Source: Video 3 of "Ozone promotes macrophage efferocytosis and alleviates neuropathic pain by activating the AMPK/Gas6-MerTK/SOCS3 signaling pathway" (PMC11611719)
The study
The authors use a mouse nerve-injury model of neuropathic pain and cultured mouse bone marrow-derived macrophages (BMDMs) to test whether medical ozone affects how macrophages take up apoptotic cells (efferocytosis), and whether AMPK and the receptor MerTK are involved.

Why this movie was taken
It belongs to a live-cell series comparing treatments of BMDMs. The printed label reads "LPS+Ozone": by the methods, LPS (1 µg/ml, 6 h) to model inflammation, and ozone (30 µg/ml, 4 h). Mouse bone marrow neutrophils, made apoptotic by UV and labelled with BCECF (green), were then added. Green is overlaid on a grey transmitted-light view; the macrophages have no stated fluorescent label. Single panel, with a white arrow whose target the paper does not specify. No clock or scale bar is visible in the frames supplied; frame interval and duration are not given. The series has one shared caption, so the match rests on file number and printed label.

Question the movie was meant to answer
How do macrophages given LPS and ozone interact with the labelled apoptotic neutrophils over time, and do they take them up?

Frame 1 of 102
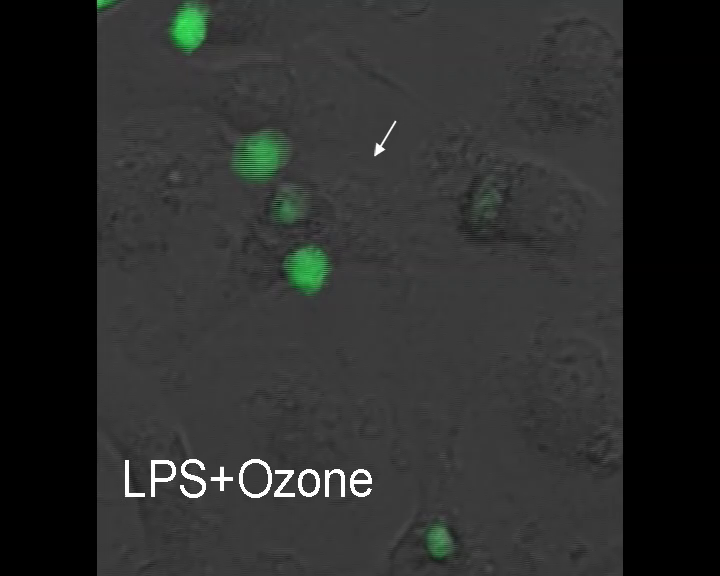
Macrophages clear dying cells here by efferocytosis. The bone marrow-derived macrophages lie flat and spread, visible only as faint granular bodies in transmitted light, while the UV-killed neutrophils are compact, round and loaded with BCECF. From other work, apoptotic cells expose phosphatidylserine, which Gas6 or Protein S bridges to MerTK. Rac-driven actin then wraps the corpse, and the phagosome fuses with lysosomes. LPS can promote MerTK shedding and so weaken uptake; the study asks whether ozone, perhaps through AMPK, supports it. This movie alone, without its comparison treatments, can show only how these treated macrophages behave.

Corpses and macrophages are already close together. Three neutrophils lie in a row on or against granular macrophage cytoplasm near the arrow; two retain strong BCECF signal and the one between them is dim. Another macrophage holds weak, patchy signal over its dense, granular region, and a compact, moderately bright corpse sits within a cell outline farther away. Because BCECF dims in acid, the weak signals could mark corpses already in acidifying phagosomes, but dye leakage, uneven loading or focus would look similar. Overlap in one projected view cannot separate binding from engulfment, so uptake is not yet established.

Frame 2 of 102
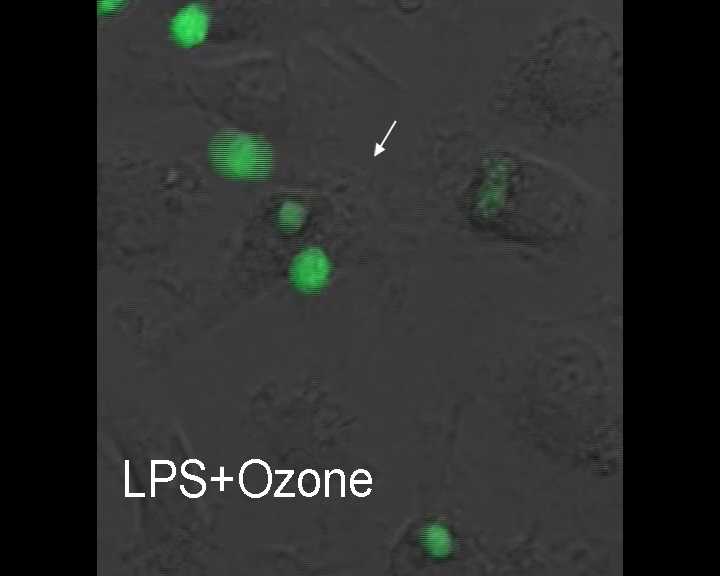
The three neighbouring corpses are not held equally. The uppermost neutrophil shifts away from the other two, which barely move and stay with the granular macrophage cytoplasm. Since its neighbours do not shift with it, stage drift is unlikely. A UV-killed neutrophil should not crawl, so it is probably being towed by a macrophage it is bound to, or is loosely attached and carried by fluid. Its broadened, striped outline comes from interlaced fields catching two positions, not from swelling. My first note grouped all three against the same cytoplasm, but this one may belong to a different macrophage or none.

The dim middle corpse now looks more compact and even, and the patchy BCECF in the other macrophage has rearranged into a longer, clearer cluster within its dense region. That cluster fits fragmented corpse material in moving phagosomes. Neither signal fades, so this interval gives no evidence of progressive acidification, and small focus changes could contribute. No new engulfment is visible.

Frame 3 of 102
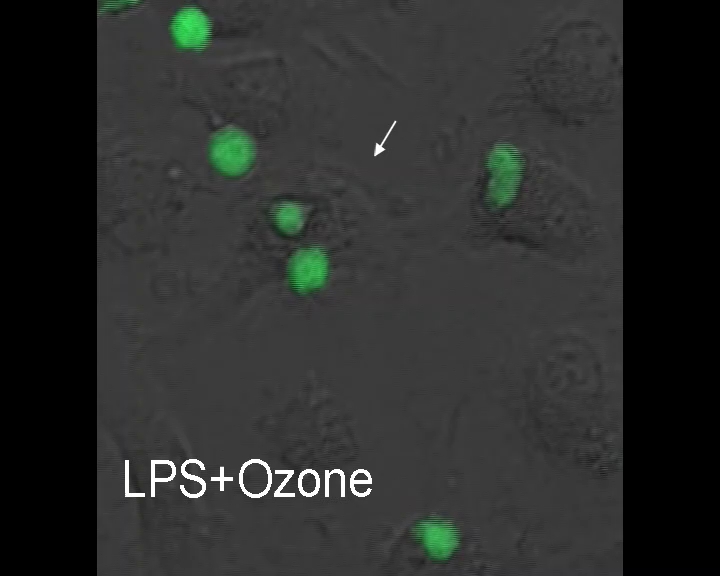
The macrophage holding the patchy BCECF now appears to carry one or two nearly intact corpses: over a single interval its speckled cluster becomes a smooth, brighter, two-lobed body at the same edge of the cell. Dispersed phagosomal fragments would hardly reassemble like this, so my fragment reading now looks wrong. More likely, a corpse pair or a deformed corpse moved into focus, perhaps as the macrophage shifted it vertically, or settled there between frames.

The small middle corpse brightens too, as does the distant one. BCECF in a phagosome that is acidifying should dim, so their earlier weakness is poor evidence of acidification; focus can explain both changes. The uppermost neutrophil is round again at its displaced position, confirming that it moved rather than swelled, while the middle and lower corpses stay beside the same granular macrophage cytoplasm. Their persistence fits tethering or earlier uptake, but no cup closure is visible.

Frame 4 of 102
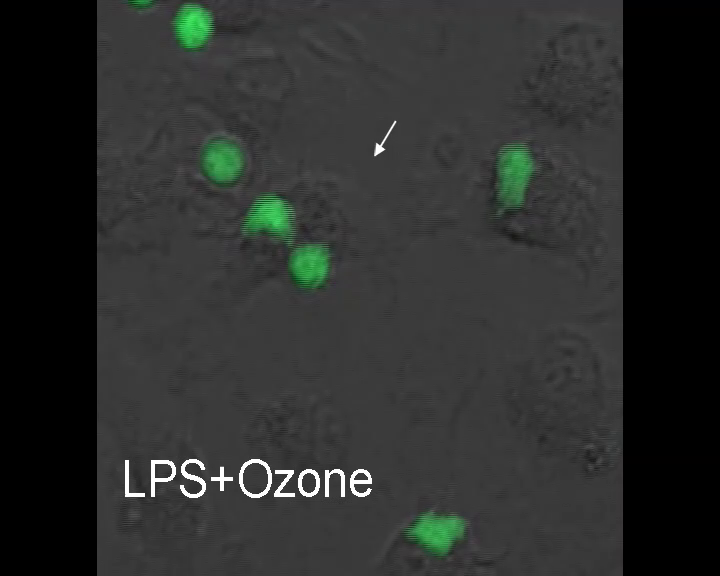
Labelled neutrophils are changing shape as well as position, so forces are acting on them or they are generating some themselves. The middle one of the three turns from a small sphere into a broader, brighter cap, its hollow side over granular cytoplasm and one flank reaching toward the lower neutrophil, which stays round. The distant one becomes lobed. Interlacing frays the edges but cannot create these outlines. A macrophage may be squeezing or pulling a soft corpse. Alternatively, UV may have left some neutrophils viable enough to crawl, so I was too firm in saying they should not. The middle cell's apparent growth probably reflects flattening or focus, or a replacement between frames.

The two-lobed body at the other macrophage becomes a single elongated mass and shifts toward the granular cell body while a nearby dark cell edge stays put. That fits inward transport, but also sliding over the surface. BCECF remains strong, and no engulfment is established.

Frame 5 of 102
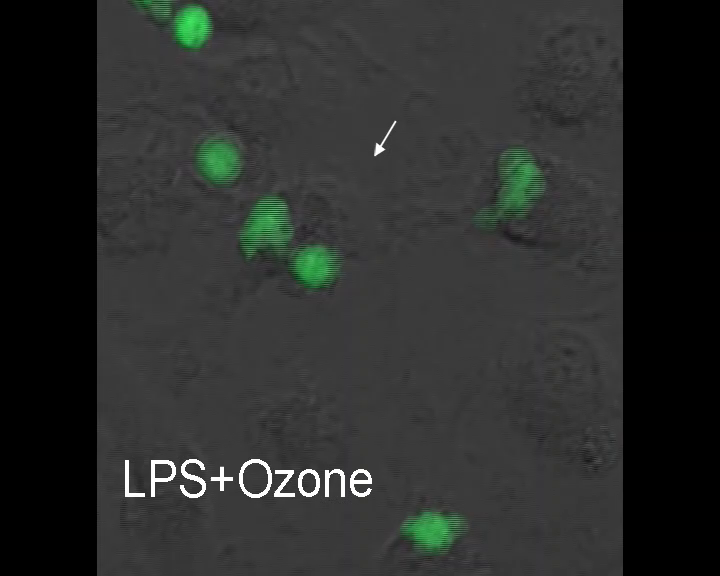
Several neutrophils keep changing shape in ways that suggest active force. At the other macrophage, the main labelled mass shifts slightly farther over the granular cell body, while a dim tail ending in a small knob now extends the opposite way. The tail's root was just visible before, so it is not purely interlacing, although the overlapping loops in the mass may be two field positions superimposed. A tethered corpse being stretched, an apoptotic protrusion, or the trailing uropod of a still-viable neutrophil could each produce it. This weakens my simple inward-transport reading, because part of the material lies outward.

The middle neutrophil keeps its notched outline, but one flank lengthens and the other draws away from the lower neutrophil, which stays round and shifts slightly away. Contact between them was therefore brief or only apparent. The distant neutrophil remodels from irregular lobes to a core with two side projections. The middle one's dimmer BCECF coincides with this reshaping and strong interlacing, so it does not indicate acidification. No engulfment is evident.

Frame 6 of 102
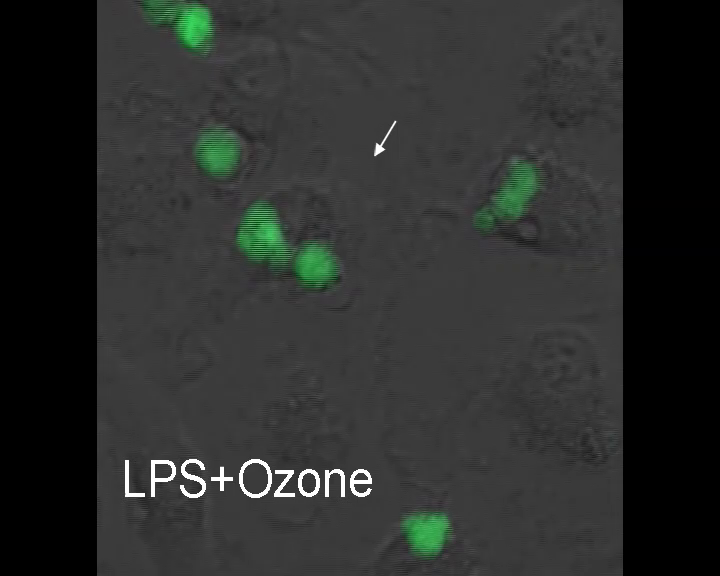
The middle neutrophil keeps reshaping: its notch fills in, the flank that had lengthened away draws back, and a blunt process now extends toward the lower neutrophil, reaching or nearly reaching it. I called their contact brief, but intermittent probing or tugging now fits better. Repeated extension and withdrawal suggests either a still-motile neutrophil or a macrophage pulling a soft corpse. Its bright core may be where two interlaced positions overlap, so it need not be concentrated dye. The lower neutrophil stays round and nearly fixed, while the uppermost edges farther away, still round.

At the other macrophage, the knob persists, rounded and joined to the main mass by a narrow neck, so it is a real bleb, lobe or constricted tail. A pale, round, vacuole-like body sits in the macrophage beside this material. It has been in the same place since frame 4, so it is a standing compartment of the cell and not a cup newly rising around the corpse. The macrophage's edge seems to curve around part of the labelled mass, which could be early wrapping or simply overlap. The distant neutrophil withdraws its side projections and compacts. Engulfment remains unproven.

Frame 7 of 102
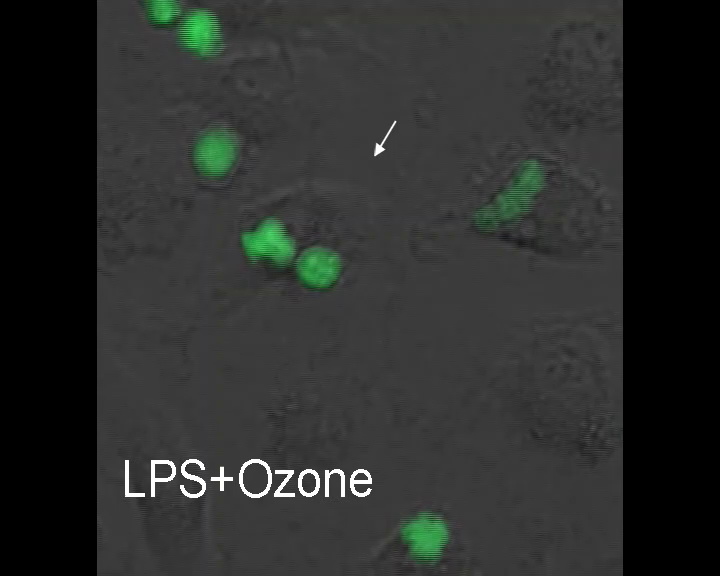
The middle neutrophil contracts and rounds up into lobes. Its tall body and the process toward the lower neutrophil give way to a compact, brighter, three-lobed form that has shifted toward that neighbour. Retracted processes would suit a still-motile cell, but rounded lobes also suit apoptotic blebbing, which in other cells needs caspase-cleaved ROCK1 to drive forceful contraction (PMC8087448), and which I had underweighted here. Pulling by a macrophage remains possible: a thin cell margin now arches over the granular cytoplasm beside it, though this does not enclose it. The lower neutrophil remains round, so the forces are local to its neighbour.

At the other macrophage, the labelled mass stretches into a narrow, beaded strand that reaches the cell's tapered tip. The narrow neck is gone, so the knob was probably part of one deformable body rather than a separating bleb. The macrophage's vacuole-like body is still there beside the strand, unchanged while the labelled material reshapes next to it, so the two are separate structures. BCECF looks dimmer, but focus or spreading could explain this as readily as acidification.

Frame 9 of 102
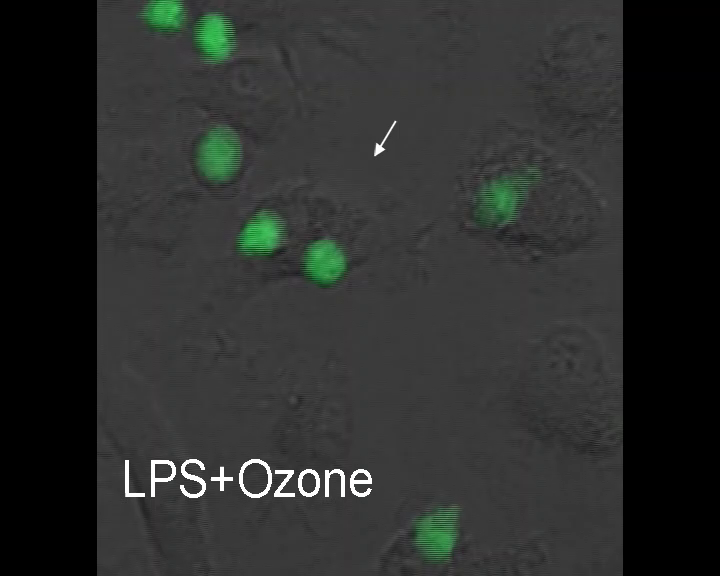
The middle and lower neutrophils now separate, so any link between them is weak or temporary. The middle one first draws in its lobes and the process facing its neighbour, then becomes a compact wedge pointing away as its body shifts outward. The lower one stays round and edges the other way, with granular macrophage cytoplasm showing in the gap. Blebbing alone, which I favoured last time, would not easily move the whole body; crawling by a still-viable neutrophil or pulling by the macrophage fits better. The distant neutrophil likewise loses its lobes and takes on a wedge shape, although interlacing exaggerates its pointed end.

At the other macrophage, the strand gathers into a compact mass near the end that reached the tapered tip, leaving a thin, dim tail. Granular cytoplasm now appears on the mass's outer side too, which fits a closer wrap or an internalised corpse, but overlap remains possible. BCECF is brighter in the gathered core, so this interval does not support steady acidification.

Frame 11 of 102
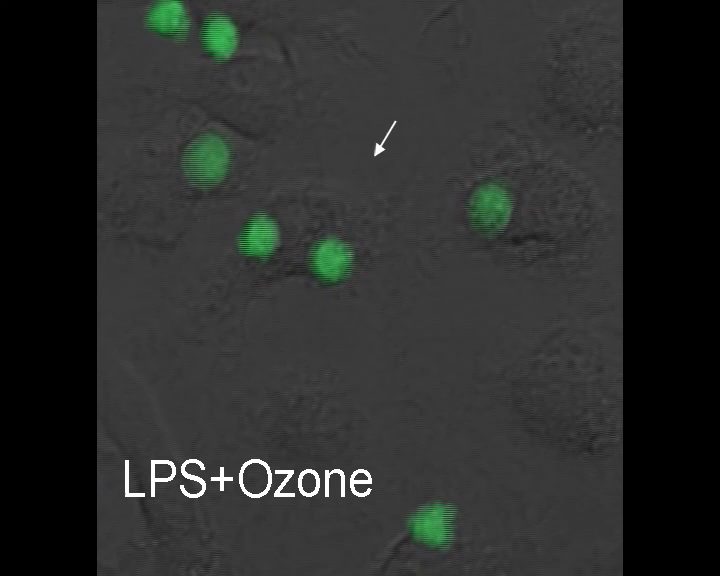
The labelled body at the other macrophage is still one coherent, deformable cell or corpse: it draws in its tail and rounds up. It dims while still elongated, then becomes a smooth, brighter sphere, so that dimming gives no support for lasting acidification. A still-viable neutrophil retracting its rear, a stretched corpse recoiling once released, or a corpse settling into a rounded phagosome could all do this. It now sits toward the outer flank of the granular cell body, with little cytoplasm clearly beyond it, so my earlier suggestion of a closer wrap is weaker.

The middle neutrophil also loses its wedge shape and becomes compact without leaving its place, while the lower one stays round and shifts slightly farther away. The uppermost neutrophil moves outward, and a dark edge, probably a macrophage margin or fold, sharpens beside it. That fits contact or carriage by a moving macrophage, but the edge does not enclose it, and no engulfment is established.

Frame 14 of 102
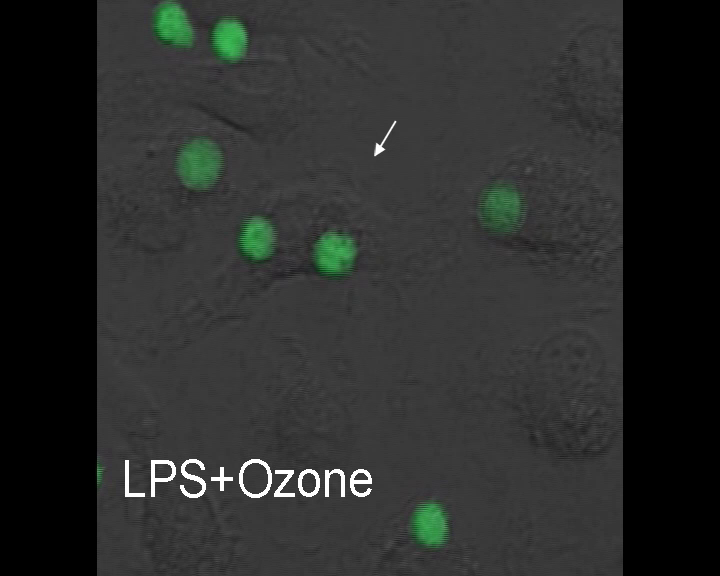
The corpse at the other macrophage is now the best candidate for uptake, though mainly because of its position. It stays round and moves slightly in the same direction as the granular cell body, as a bound or internalised corpse would. Its BCECF slips by about a sixth without any change of shape. An acidifying phagosome would fit, but the loss is small: the middle neutrophil shows a passing dip that is larger and then partly recovers, so dye leakage or a small focus shift could do the same, and no cup is visible.

Elsewhere, the strong deformations subside. The distant neutrophil loses its wedge shape and becomes oval, and the middle one stays compact. The lower one becomes mottled with small dark spots, perhaps vacuoles or early breakdown. The large, dimmer uppermost neutrophil shifts a little farther outward, with granular cytoplasm now visible around it, probably a macrophage beneath or around it.

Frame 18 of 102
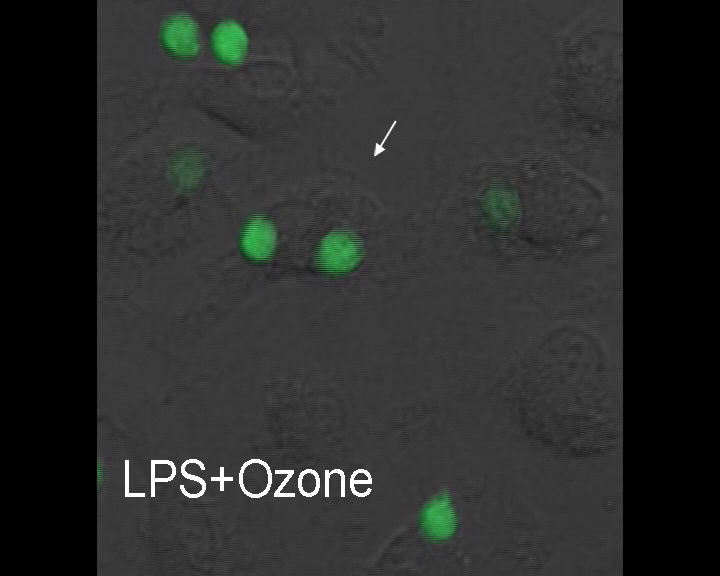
Two corpses at two different macrophages now lose BCECF together. The uppermost neutrophil drops by about two thirds to a faint, smaller disc while shifting slightly toward neighbouring granular macrophage cytoplasm, and the round corpse at the other macrophage loses about half over the same frames. Nearby neutrophils keep their signal, which argues against general bleaching. Acidification in phagosomes could quench the dye in both. The uppermost cell was already large and dim, so secondary necrosis, with swelling and then leakage through a failing membrane, fits equally well there. A change of focus is also possible, but it would have to affect these two and spare the rest. No enclosing cup is visible at either.

At the other macrophage, granular cytoplasm now shows on the corpse's outer side as well. This modestly strengthens the uptake reading, although sharper focus contributes. The middle and lower neutrophils stay bright and nearly in place; the lower one's dark spots fade, so my suggestion of early breakdown looks doubtful. The distant neutrophil shifts and forms a small point, so some deformation continues.

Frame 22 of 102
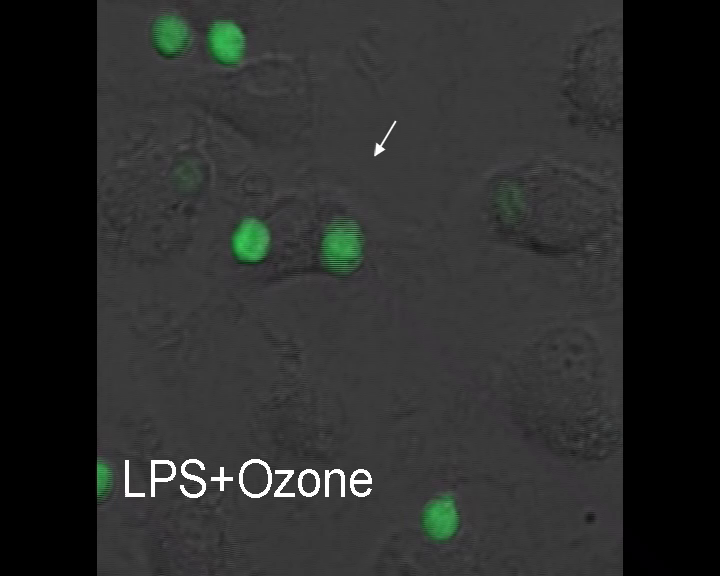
The two fading corpses keep losing BCECF side by side in time, each falling to well under half of its signal four frames ago, while only one still looks enclosed. At the other macrophage, the corpse becomes a faint, mottled oval that moves with the cell, and the cell's outline runs around its outer side as well as over the granular body. The uppermost neutrophil shrinks to a faint disc beside granular cytoplasm. A pale curled fold lies along its outer flank, but the fold runs on well beyond the corpse and is sharp only now, so it could be a ruffle or loose membrane and is weak evidence of wrapping.

Acidification of a maturing phagosome could quench the dye, with breakdown of the corpse making it patchy. Leakage or vertical movement could still contribute, and cup closure was not seen. Because both corpses follow nearly the same time course, the speed of dye loss alone cannot tell an enclosed corpse from a leaking one. The middle neutrophil stays bright against its macrophage's edge, so contact alone does not cause fading. One of the pair beyond the uppermost neutrophil weakens moderately without a visible surrounding macrophage.

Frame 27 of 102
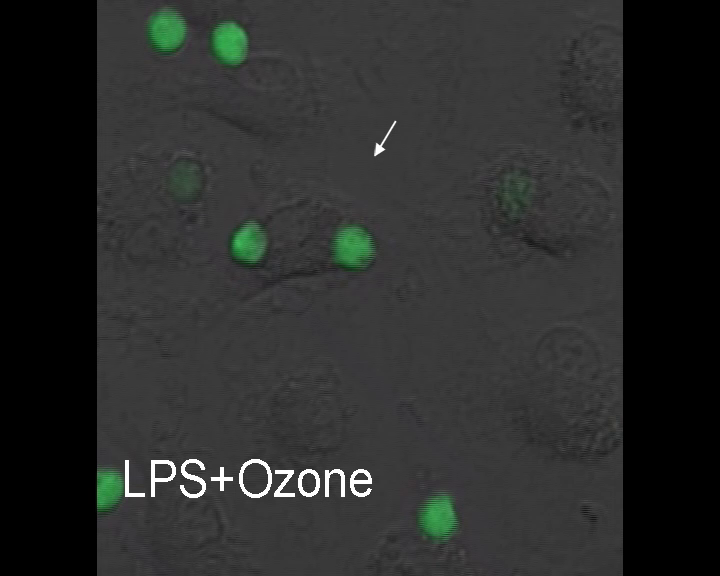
The two faded corpses stop dimming and hold a low BCECF signal, as corpses in already acidic phagosomes could. Both in fact brighten by about half again within the same few frames although they lie at different macrophages, so a small shared focus change is the likeliest reason. The uppermost one broadens slightly as a tight rim sharpens around the disc. That rim could be a close-fitting phagosome, but also the corpse's own edge in better focus. At the other macrophage, the corpse's signal turns speckled while granular cytoplasm shows more broadly around it. Corpse breakdown inside a spreading macrophage fits, although focus also changes and no cup closure is seen.

The middle and lower neutrophils sit at opposite ends of one granular macrophage, and the lower one moves farther outward. The macrophage is probably carrying both on its surface as it spreads. The middle one becomes smaller and mottled and loses about a third of its signal, a possible early change or a shift in height. One of the distant pair regains signal, so its earlier dimming was reversible, probably focus.

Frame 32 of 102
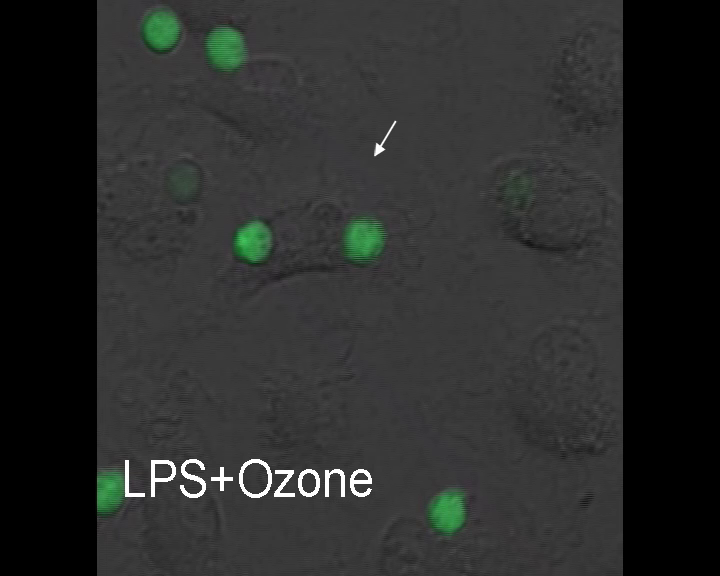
Both faded corpses resume losing signal, each by about a third, so the plateau was only temporary; what separates them is form. At the other macrophage, the corpse's speckled BCECF thins to a faint patch just inside the cell's flank, while the macrophage draws in its broad granular fringe and becomes a compact oval with a sharp outline. My spreading reading therefore no longer holds for this cell. Loss of dye inside a continuous cell border fits a corpse being acidified and broken down in phagosomes, and keeps this the better case for uptake; leakage or focus could still contribute. The uppermost corpse stays a smooth disc with a tight rim, which could still be its own edge.

The middle and lower neutrophils stay bright, so neither shows sign of entering an acidic compartment. The lower one moves steadily outward while the middle one shifts only slightly, probably as the macrophage between them stretches or carries them. The middle one rounds up again with a few dark spots and regains part of the signal it had lost, so its mottling is not clearly breakdown.

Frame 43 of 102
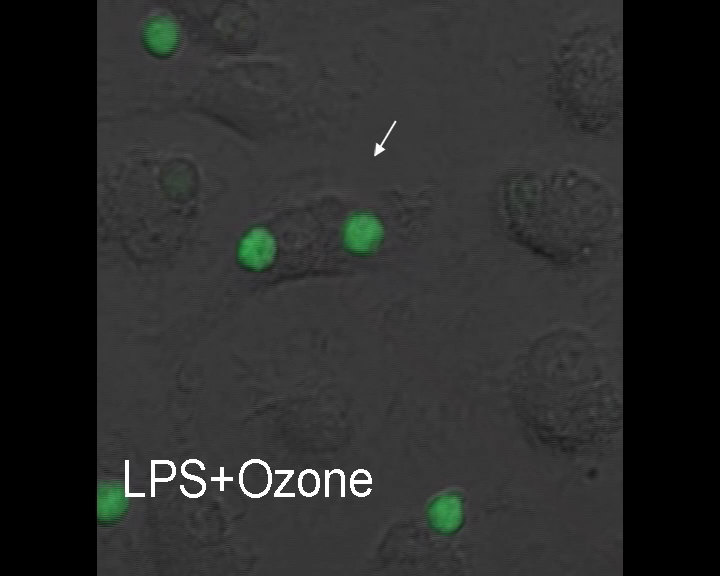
One neutrophil of the pair beyond the uppermost corpse abruptly loses its BCECF, going from bright to nearly dark within about four frames. Its partner stays bright, so bleaching is unlikely. What remains is a rounded, mottled body that shifts by about a third of a cell width toward dark granular cytoplasm at its far side. That cytoplasm already touched the neutrophil before the loss, and its edge now runs on into the body's lower rim. Rupture in secondary necrosis would explain the sudden loss, but the shift and the shared edge also fit a macrophage drawing the corpse in. Dye leakage is therefore a real possibility for the other faded corpses; their slower loss still suits acidification, but I gave leakage too little weight.

The uppermost corpse remains a faint, rimmed disc, which could equally be a leaky ghost. At the other macrophage, the residual signal nearly vanishes among rounded, vacuole-like outlines inside the cell border, still the better case for uptake.

The middle and lower neutrophils stay bright. The lower one's outward movement stops, and the pair tilts slightly as the macrophage's concave edge straightens, consistent with surface attachment.

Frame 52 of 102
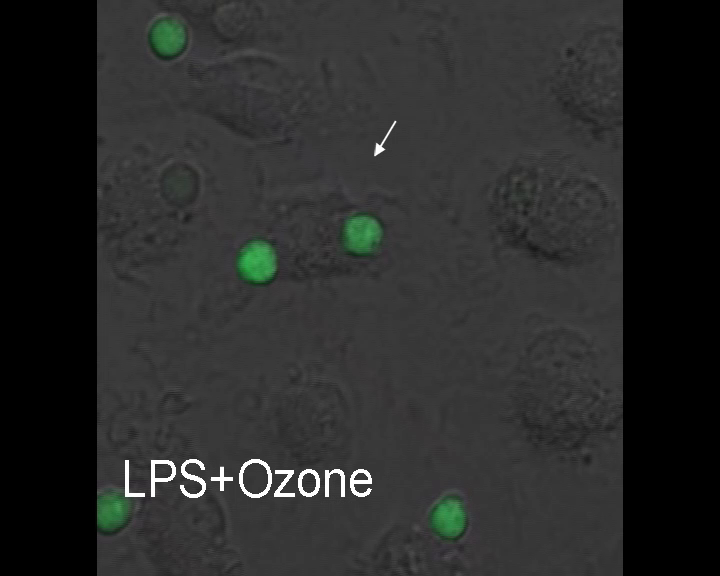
The two corpses at the ends of the shared macrophage begin to differ a little. The lower neutrophil, at the arrow end, loses about a sixth of its BCECF while the middle one brightens. The loss is only slightly more than in two neutrophils elsewhere, and the cell stays round and in place with its rim plainly visible and no cup around it. Early acidification after uptake, slow leakage or bleaching, or a small change in height would all look like this.

The middle neutrophil slides by about a quarter of its width toward the macrophage's underside, and its dark spots fade, so its mottling was not lasting breakdown. The macrophage's straight edge turns soft and granular in some frames and is sharp again in the frame between them, so this is a focus change and not a lasting retraction. The corpse's slide continues through it, consistent with being carried on the cell surface.

The uppermost corpse is now almost dye-free yet smooth and intact in outline, so leakage remains as plausible as quenching. At the other macrophage, only faint specks persist within coarse granules, consistent with late corpse processing.

